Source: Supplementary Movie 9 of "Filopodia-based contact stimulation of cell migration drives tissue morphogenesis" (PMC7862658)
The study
The authors culture Drosophila pupal testes outside the animal, from about 33 h after puparium formation, and film nascent myotubes (smooth-like muscle precursors) as they migrate as a sheet over the testis. They use genetic, drug and laser perturbations to study how the cells move.

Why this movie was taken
It is part of the basic description of cell–matrix adhesions in unperturbed (apparently wild-type) myotubes. The cells express FAT-EGFP, a focal adhesion targeting reporter, shown in greyscale; it labels cell–matrix adhesions, over a diffuse signal in the cell bodies. The file opens on a wider view of the sheet (scale bar appears to read 20 µm) and ends on a closer view (smaller bar, label hard to read, possibly 5 µm). No clock is visible in the two frames seen. The methods give z-stacks every 2 min over 2 h for close-ups in general; the interval of this movie is not stated separately.

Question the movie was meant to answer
Where are cell–matrix adhesions found in the migrating myotubes, how do they change over time, and does their behaviour depend on position in the cell?

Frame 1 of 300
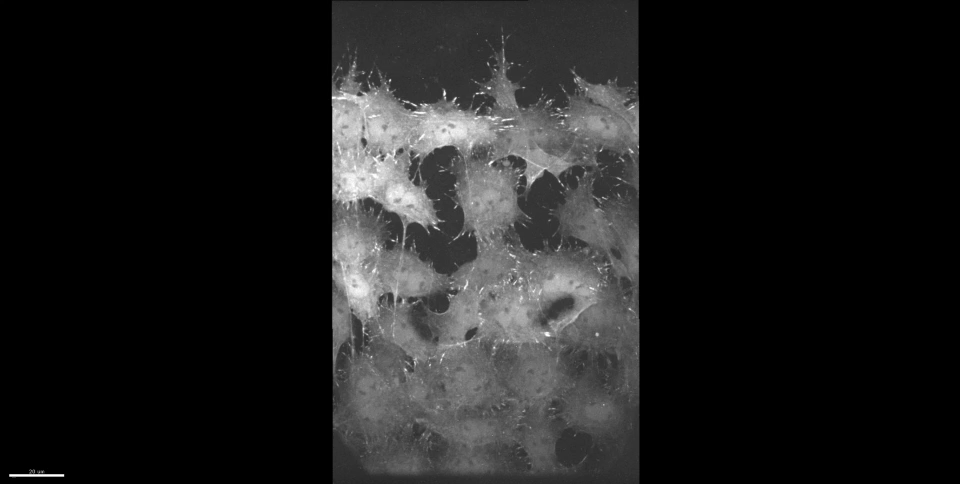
These nascent myotubes are smooth-like muscle precursors that spread over the pupal testis as a cohesive sheet, which will later form its muscle coat. Each cell must grip the matrix, extend and let go while staying attached to its neighbours. In other migrating cells, integrin clusters link matrix to actin, and the FAT domain of focal adhesion kinase joins them by binding partners such as paxillin. FAT-EGFP therefore marks where the myotubes hold on, and the movie asks whether adhesions form, last and disassemble differently at different places in a cell.

At this moment the sheet is continuous but perforated. Its foremost cells face open substrate, probably the direction of advance, and send out spiky, filopodia-like protrusions with FAT-EGFP streaks along them and at their tips. Similar streaks fringe cells bordering the internal gaps, so gripping is not confined to the leading row. Streaks also mark places where neighbours meet or overlap; several between front-row cells lie parallel to the front, perhaps along lateral tension. Some gap margins are smooth, concave and poor in adhesions, which suggests contractile edges strung between anchored points. Thin strands trailing from some cells could be retraction fibres or stretched contacts. Adhesion turnover cannot be judged from one frame.

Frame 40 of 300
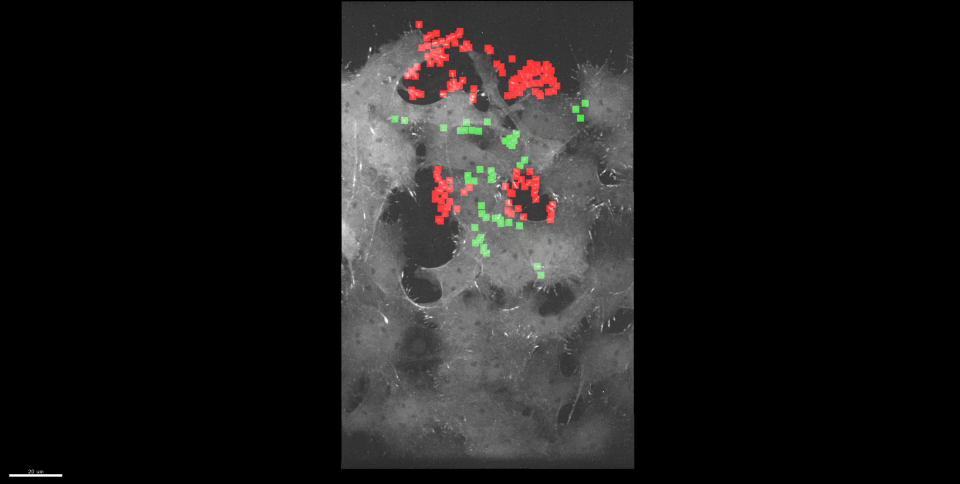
The sheet advances unevenly while its cells remodel both their grip and their gaps. The front-row cells on one flank push well ahead onto bare substrate, and a broad extension reaches the spiky protrusion of the neighbouring cell, almost enclosing a new gap behind it. One internal gap shrinks as cells close in around it, while two others merge into a larger hole after the tapered cell between them withdraws.

Adhesions turn over along with this: the strong parallel streaks between front-row cells disappear early, so those grips were temporary. As they go, the front margin there becomes a smooth, concave, FAT-EGFP-lined arc, supporting the earlier guess of a contractile edge, though myosin is not labelled.

The authors' overlaid marks, probably tracked adhesions, form two classes, one at free edges and one where cells border each other. Free-edge marks accumulate, whereas contact marks stay sparser and come and go. This hints at position-dependent behaviour, but without a legend, mark number cannot be read as adhesion number or lifetime.

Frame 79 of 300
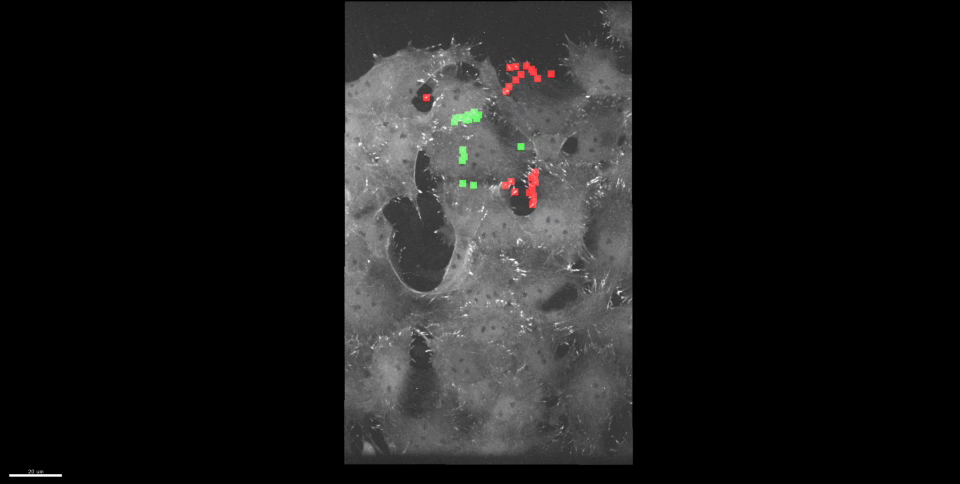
The sheet is now sealing its gaps more than extending its front, which makes little clear headway. The gap newly enclosed behind the leading cells shrinks early as spiky, FAT-EGFP-rich edges spread into it, leaving small remnants; the marked gap deeper in the sheet shrinks more slowly. Adhesive protrusions probably pull these margins inward.

Closure is neither uniform nor secure. A neighbouring cell reaches across the forward part of the large gap and pinches off an oval opening by about frame 48, but this link thins until by frame 79 the two openings are almost joined again. At its rear the large gap gains a small adjoining gap when the thin process between them withdraws, by about frame 56. Its rear rim becomes a smooth, rounded, FAT-EGFP-lined arc, consistent with tension along that edge.

FAT-EGFP streaks also become more prominent in bands behind these gaps, probably where cells meet or overlap, so grip is being reorganised well inside the sheet. Both classes of mark dwindle while unmarked streaks persist at the front, so the marks are a selected subset, and their earlier build-up at free edges cannot be read as a position-dependent trend.

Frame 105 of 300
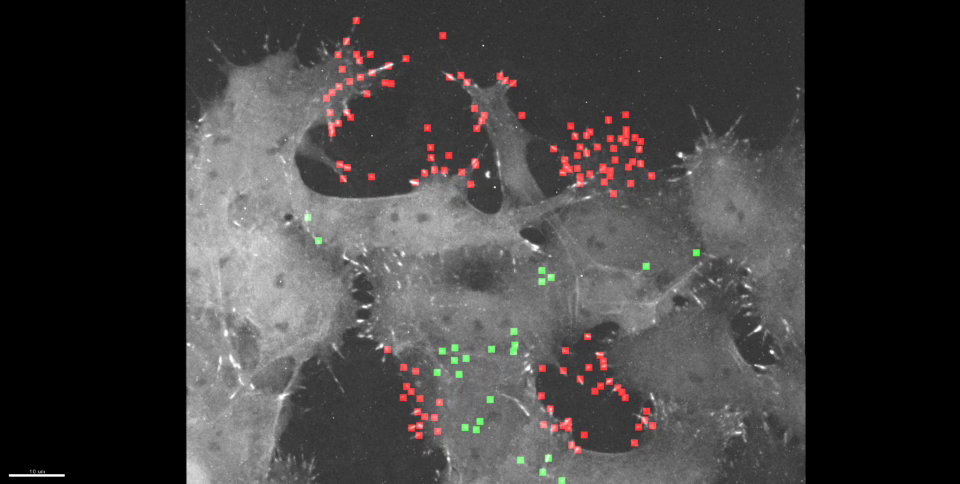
Up to frame 96 the sheet keeps closing its gaps unevenly. The marked gap deeper in the sheet narrows further, while the large gap stays open and the oval opening at its forward end rejoins it. A tapered process lengthens into it and a second one reaches in from its flank, but its rear rim remains a smooth arc. A leading cell also sends an oblique, spiky lobe across the front toward its neighbour.

The sudden reopening after that is not tissue rupture: as the view enlarges, the movie rewinds. Marks return and the bay enclosed around frame 40 is open again, with its two facing protrusions still apart.

At this scale, FAT-EGFP streaks sit at filopodial tips and along spiky edges, whereas the bay's concave rear edge has few, consistent with protrusive grip alternating with tensile margins. Where neighbours nearly touch, short adhesion-rich bridges span a narrow cleft, possibly nascent or persisting cell–cell contacts. Free-edge marks are again more numerous, but they remain a selected set.

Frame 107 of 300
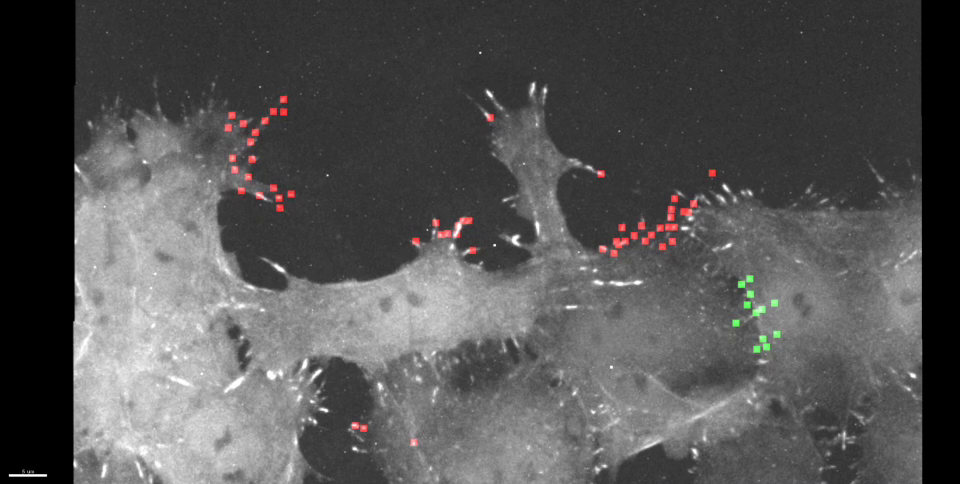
The sheet is not pulling apart in these frames. The movie is probably still rewinding as it zooms in, because the strong FAT-EGFP streaks parallel to the front, lost before frame 40, are back below the upright protrusion, and the two protrusions facing across the bay stand much farther apart for the size of their cells.

If so, read in forward time the flank cell extends its spiky lobe toward the neighbouring protrusion. Meanwhile the adhesion-rich strand bridging the bay's rear corner disappears and the rim there becomes smoother, as expected when an anchored edge lets go and tension rounds it.

At this scale, FAT-EGFP streaks sit at the tips of the upright protrusion and its side spike and fringe the neighbouring cell's front, while its concave flanks carry few. Contact marks cluster along one border between front-row cells, where short spiky streaks lie close to a neighbour, so gripping probably continues where cells meet. These jumps are too coarse to give adhesion lifetimes.

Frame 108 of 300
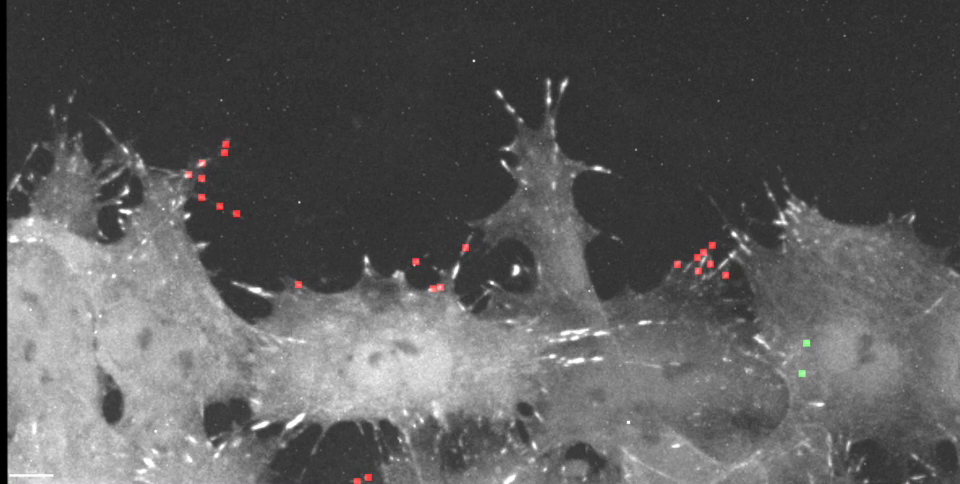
The sheet has not suddenly torn. The film has probably jumped back again, to near the start of the sequence, since the parallel FAT-EGFP streaks between front-row cells are stronger and more numerous than in the previous frame.

Read in forward time, from this frame to the previous one, the flank cells turn a perforated, spiky front into a nearly continuous lobe. Small openings between their protrusions, lined by FAT-EGFP streaks, fill in, the oval gap behind them closes and the notched gap beside it narrows to a slit. Adhesive protrusions probably grip across each opening while the membrane spreads between them. The upright cell does the reverse at its base, where a rounded hole with an adhesion-rich strand on its outer rim opens toward the bay, probably as that strand lets go or retracts.

The parallel streaks meanwhile thin out, so these grips near cell contacts are already being dismantled. Both classes of mark are sparse here, but that probably reflects tracking near its start, not fewer adhesions.

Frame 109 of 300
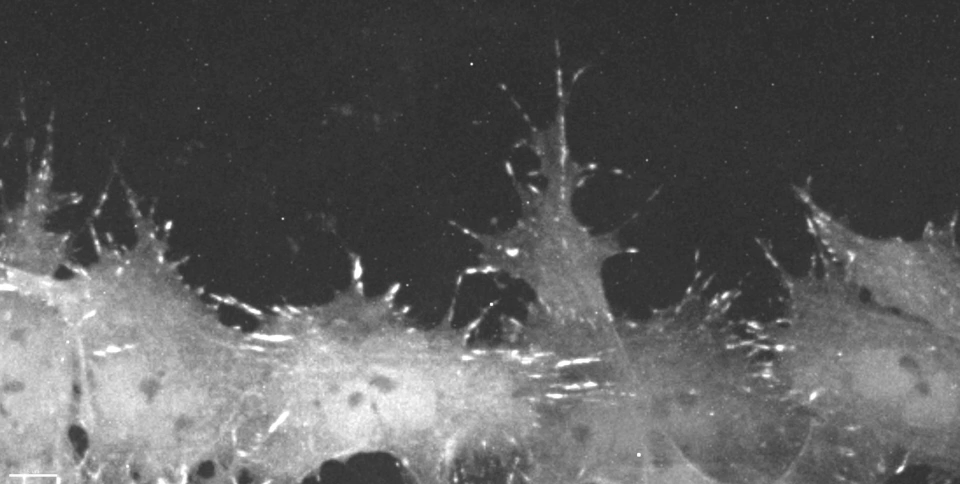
The film has probably jumped back once more, to or near its start: the tracking marks are gone and the parallel FAT-EGFP streaks between front-row cells are at their strongest. The sheet has therefore not abruptly rebuilt these grips.

Read in forward time, from this frame to the previous one, the front-row cells lose adhesions along both borders of the central cell, and openings appear or widen there. On one side, thick streaks beside a small notch fade as it enlarges. On the other, a dense row of short streaks thins out and a jagged cleft opens. Loss of these grips probably lets cell tension draw the margins apart, though contact opening could come first. Below the upright cell, adhesive strands crossing the gap mostly disappear, leaving the rounded hole.

A streak near the central cell's rear now lies within the sheet, whereas later openings flank similar streaks, perhaps anchors resisting rear retraction.

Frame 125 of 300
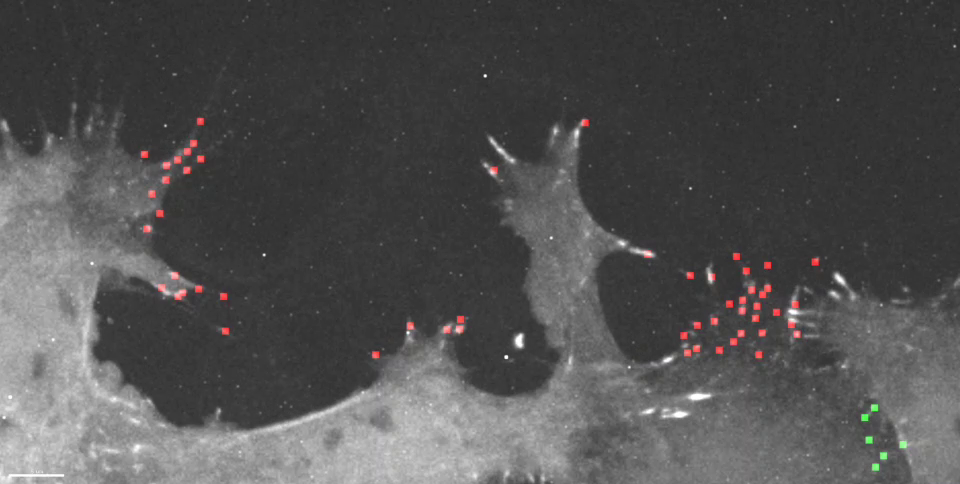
The front-row cells now play through continuously, and grip behaves differently at advancing and opening edges. The flank cell fuses several spiky protrusions into a broad lobe and sends a side process toward the upright cell. FAT-EGFP marks appear along its thin spikes before membrane fills in behind, so new adhesions probably stabilise each extension.

Beside it, the notch becomes a wide bay as streaks along its inner margin fade. One bright streak at the central cell's edge holds while the margins on either side become smooth, and it is lost only at the end. Rounding therefore began before this anchor let go, refining the order given at frame 107. Rounded bumps then appear on the flank cell's margin, possibly blebs or recoiling membrane.

The upright cell narrows as its basal strands withdraw, leaving an isolated FAT-EGFP remnant, perhaps torn off on the matrix. Beyond it, neighbouring cells close their cleft with adhesion-rich protrusions, while the parallel streaks dwindle to a few.

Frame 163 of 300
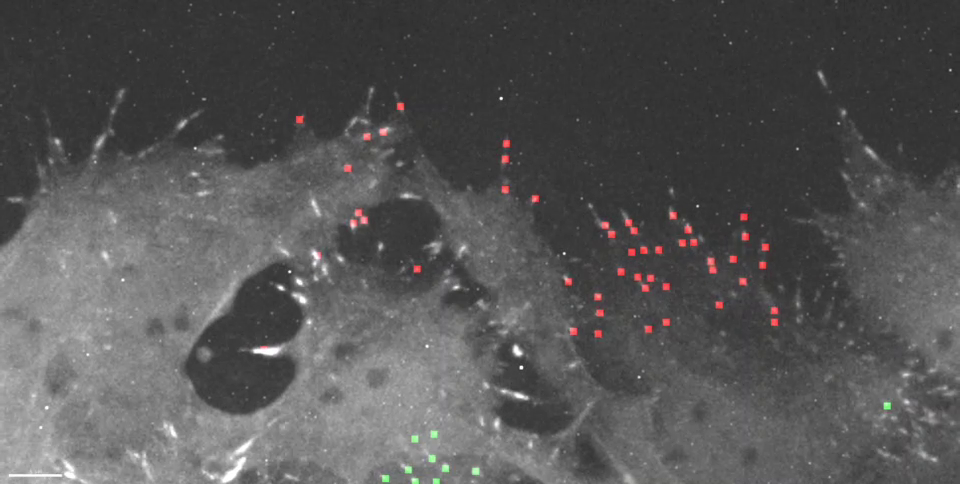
The front-row cells seal the bay by bridging it first and filling it afterward. The flank cell sends a slender process tipped and lined with FAT-EGFP streaks toward the upright cell, which leans to meet it. They touch near frame 144, and a broad lobe fills in behind. The central cell's spiky protrusion then reaches both neighbours, splitting the bay into smaller gaps that keep shrinking.

Grip outlasts first contact. Short streaks stay clustered where these protrusions meet or overlap, so cells probably keep holding the matrix while they join. Fewer of these streaks carry free-edge marks as the edges become enclosed, perhaps only because of how they were selected.

Not every anchored process succeeds. The flank cell's side process keeps adhesive tips until about frame 148, then collapses to a short stub by frame 150. By about frame 155 this stub is a small body with diffuse signal lying apart from the margin, probably a shed piece of the cell, and a thin process with one intense streak later enters the same gap from the opposite side. The bright FAT-EGFP remnant beside the upright cell is not fixed in place: it changes shape and swings about 5 µm between frames 130 and 133, while the base of the upright cell moves less than 1 µm. It is therefore probably loosely held or still tethered rather than an adhesion firmly left on the matrix, and cells later close around it.

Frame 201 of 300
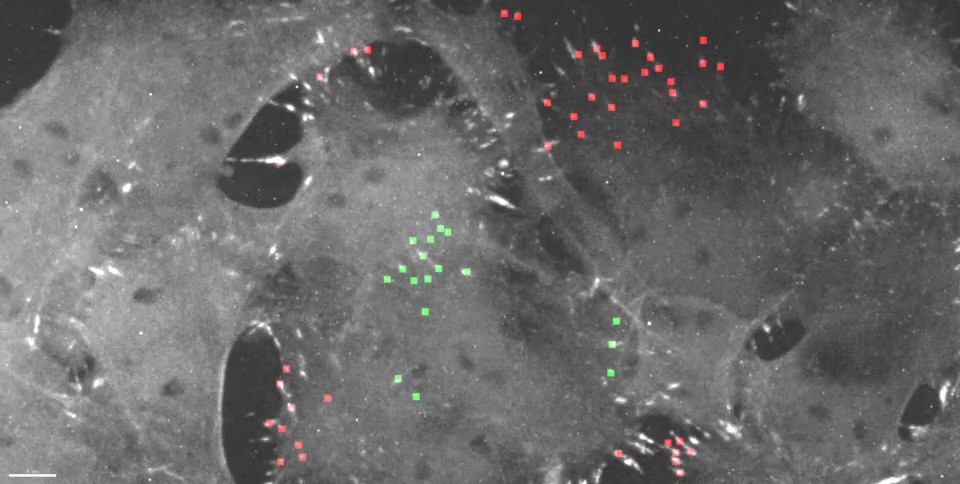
The front-row cells keep closing their gaps while the contact at the front shrinks without clearly breaking. The upright cell withdraws to a rounded tip as the flank cell's spiky lobe extends past it, and the open notch between them deepens. The broad strip that joined them at frame 163 narrows by about frame 187 to thin strands rich in FAT-EGFP streaks. These still link the two cells at frame 197, and the opening behind them keeps shrinking, so grip on the matrix probably helps hold a contact that is being pulled thin.

In the smaller gap, the process with the intense FAT-EGFP streak spans the opening by frame 166, then thins and is gone by about frame 190. The gap shrinks and rounds up, so closure did not require the strand to persist; margin spreading and perhaps edge tension could finish the job. Beside it, streaks lengthen into an aligned row inside the sheet, possibly adhesions loaded along a contact or actin cable.

The last change is another rewind, to near frame 169, with the view shifted rearward: the spanning strand is back. An internal gap there has one smooth margin opposite an adhesion-rich margin carrying free-edge marks, so this class includes internal gaps as well as the front.

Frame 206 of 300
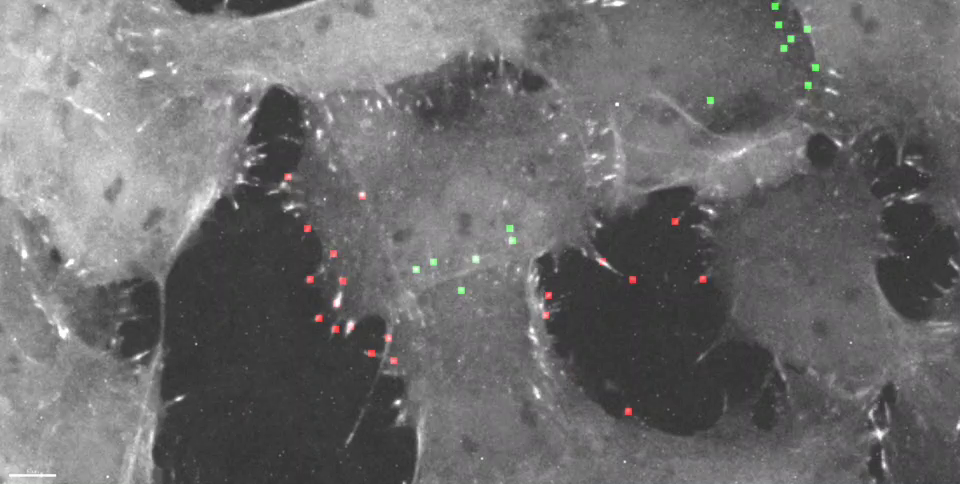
The sheet is not tearing open; the film is still stepping back toward its start while the view moves rearward. Read in forward time, from this frame to the previous one, two rear-row cells close a large gap from its narrow forward end, but not in one smooth run. FAT-EGFP streaks face each other across that neck, bridge it and leave a small hole. The bridge behind that hole then opens again, so the hole rejoins the gap, and a new contact forms farther rearward, cutting off an oval opening. Meanwhile the most forward part of the gap fills in.

Streaks persist for a while within the filled region, then become more scattered, supporting the idea that grip outlasts first contact and is later dismantled. The oval opening narrows with one smooth margin and one adhesion-rich margin, so closure probably combines protrusion on one side with tension or passive yielding on the other. The rounded gap across the central cell also shrinks, with streaks around much of its rim.

Sparser marks here probably reflect tracking near its start, not fewer adhesions.

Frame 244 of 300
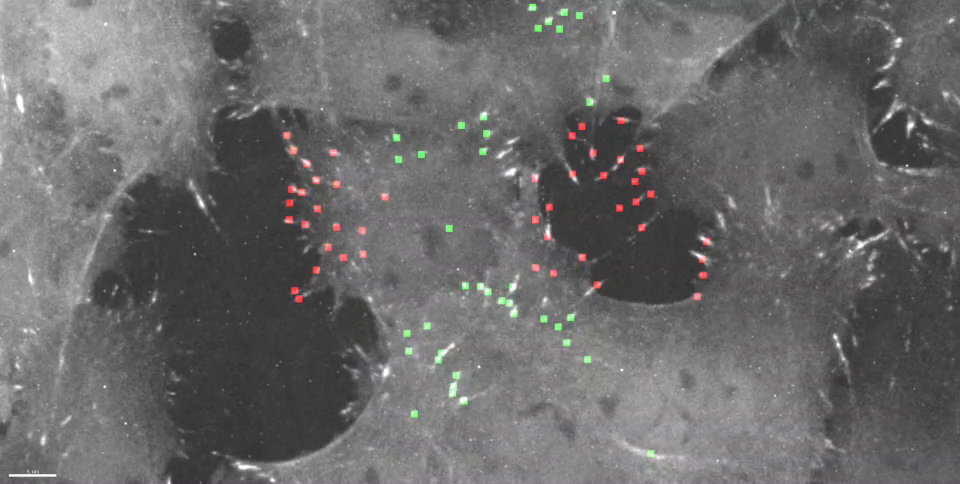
The rear-row cell beside the large gap first withdraws, then switches to protrusion. The film has stepped back to near its start again; from there (frame 212) the cell's long, spiky, FAT-EGFP-tipped end is drawn in by frame 219. Its margin becomes a smooth, FAT-EGFP-bright arc through frame 231, probably a tensed edge, although thicker or folded membrane could also brighten it. By frame 238 the arc dims and spikes emerge, and one carries a strong streak by frame 244. So a smooth margin is a reversible state rather than a fixed property of that part of the cell.

Continuous playback confirms the zip-like closure across the gap's forward neck, leaving a small hole. The adjoining gap also largely fills beneath the thin strand beside it. The central cell's flanks keep gripping as they spread, while the smaller gap's rear rim stays smooth as it moves forward. Contact streaks recur farther forward within the sheet, by replacement or sliding; these samples cannot tell which.

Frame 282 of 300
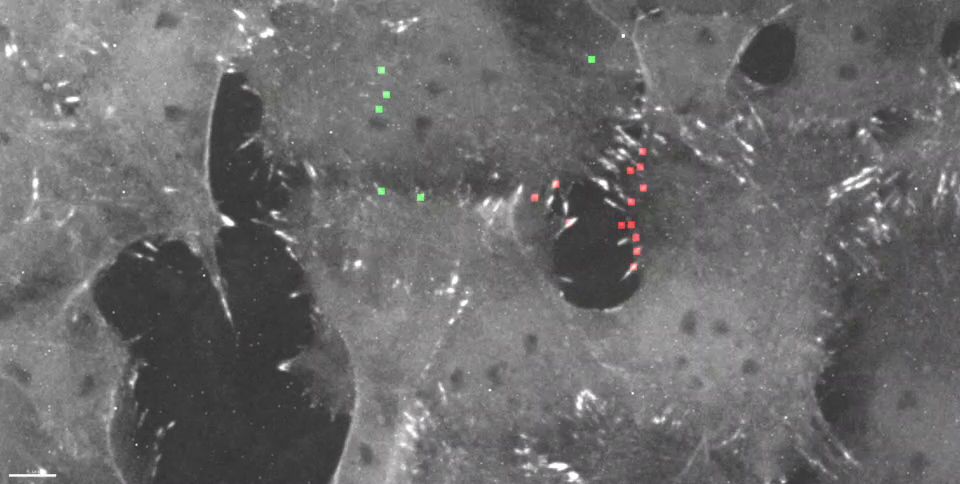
The rear-row cells partition the large gap by reaching across it, but their forward seal first fails: by frame 250 the small hole left by the zip-like closure has rejoined the gap, so that closure was reversible. The rear-row cell then advances a spiky, FAT-EGFP-tipped lobe and meets the central cell by frame 257. Above this bridge, an oval gap narrows between the central cell's adhesion-rich edge and a smooth arc opposite, which was protrusive just before. The bridge stays studded with streaks but thins until, by frame 282, little more than an adhesion-tipped strand holds it.

Below the bridge, the same lobe withdraws. Its margin draws into scalloped arcs around FAT-EGFP streaks, then into one broad arc, leaving a thin process anchored along its length, probably a retraction fibre under tension. By frame 263 the thin process that formed the large gap's rear rim has withdrawn, so the gap merges with the opening behind it and runs out of view. The wide view showed this merged gap still closed by a rounded rear rim, so the sheet is not opening freely rearward.

The smaller gap shrinks steadily, mainly at its forward end, where streaks form an aligned row beside the newly covered area. Unmarked streaks persist as marks dwindle, so this is again no measure of adhesion loss.

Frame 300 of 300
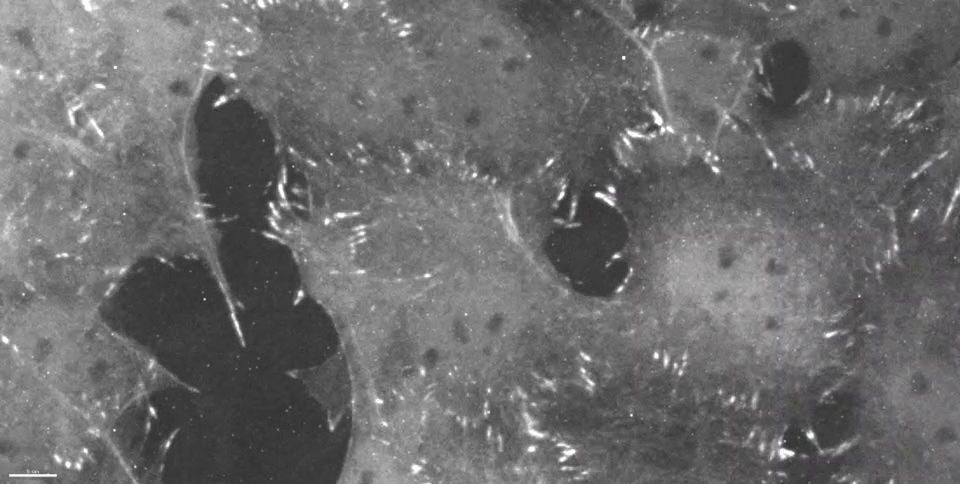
The rear-row cells lose one hold and gain another, so contact across gaps stays reversible to the end. The bridge between the rear-row and central cells gives way by about frame 284, and the oval gap rejoins the large gap through a neck, then widens. Only the thin process persists, still streaked with FAT-EGFP to its tip. Across the large gap, margins draw into concave arcs between tapered, FAT-EGFP-lined processes, probably tension between points that still grip.

Behind the cell next to the smaller gap, a crescent-shaped opening does close. Short FAT-EGFP streaks multiply along its margin as it narrows to a slit, and one strong streak lasts almost until closure, then fades. Another opening appears farther back. The smaller gap barely shrinks now and keeps its streaked rim.

Across the sheet, streaks favour cell margins and contacts over cell centres. Marks vanish by frame 297 while streaks remain. Over this whole close-up, free-edge marks last longer than contact marks, a median of about five successive images against two, or roughly 10 against 4 min if images are 2 min apart. If the marks follow adhesions faithfully, grips are held longer at free edges than where cells touch, although this is a selected set.

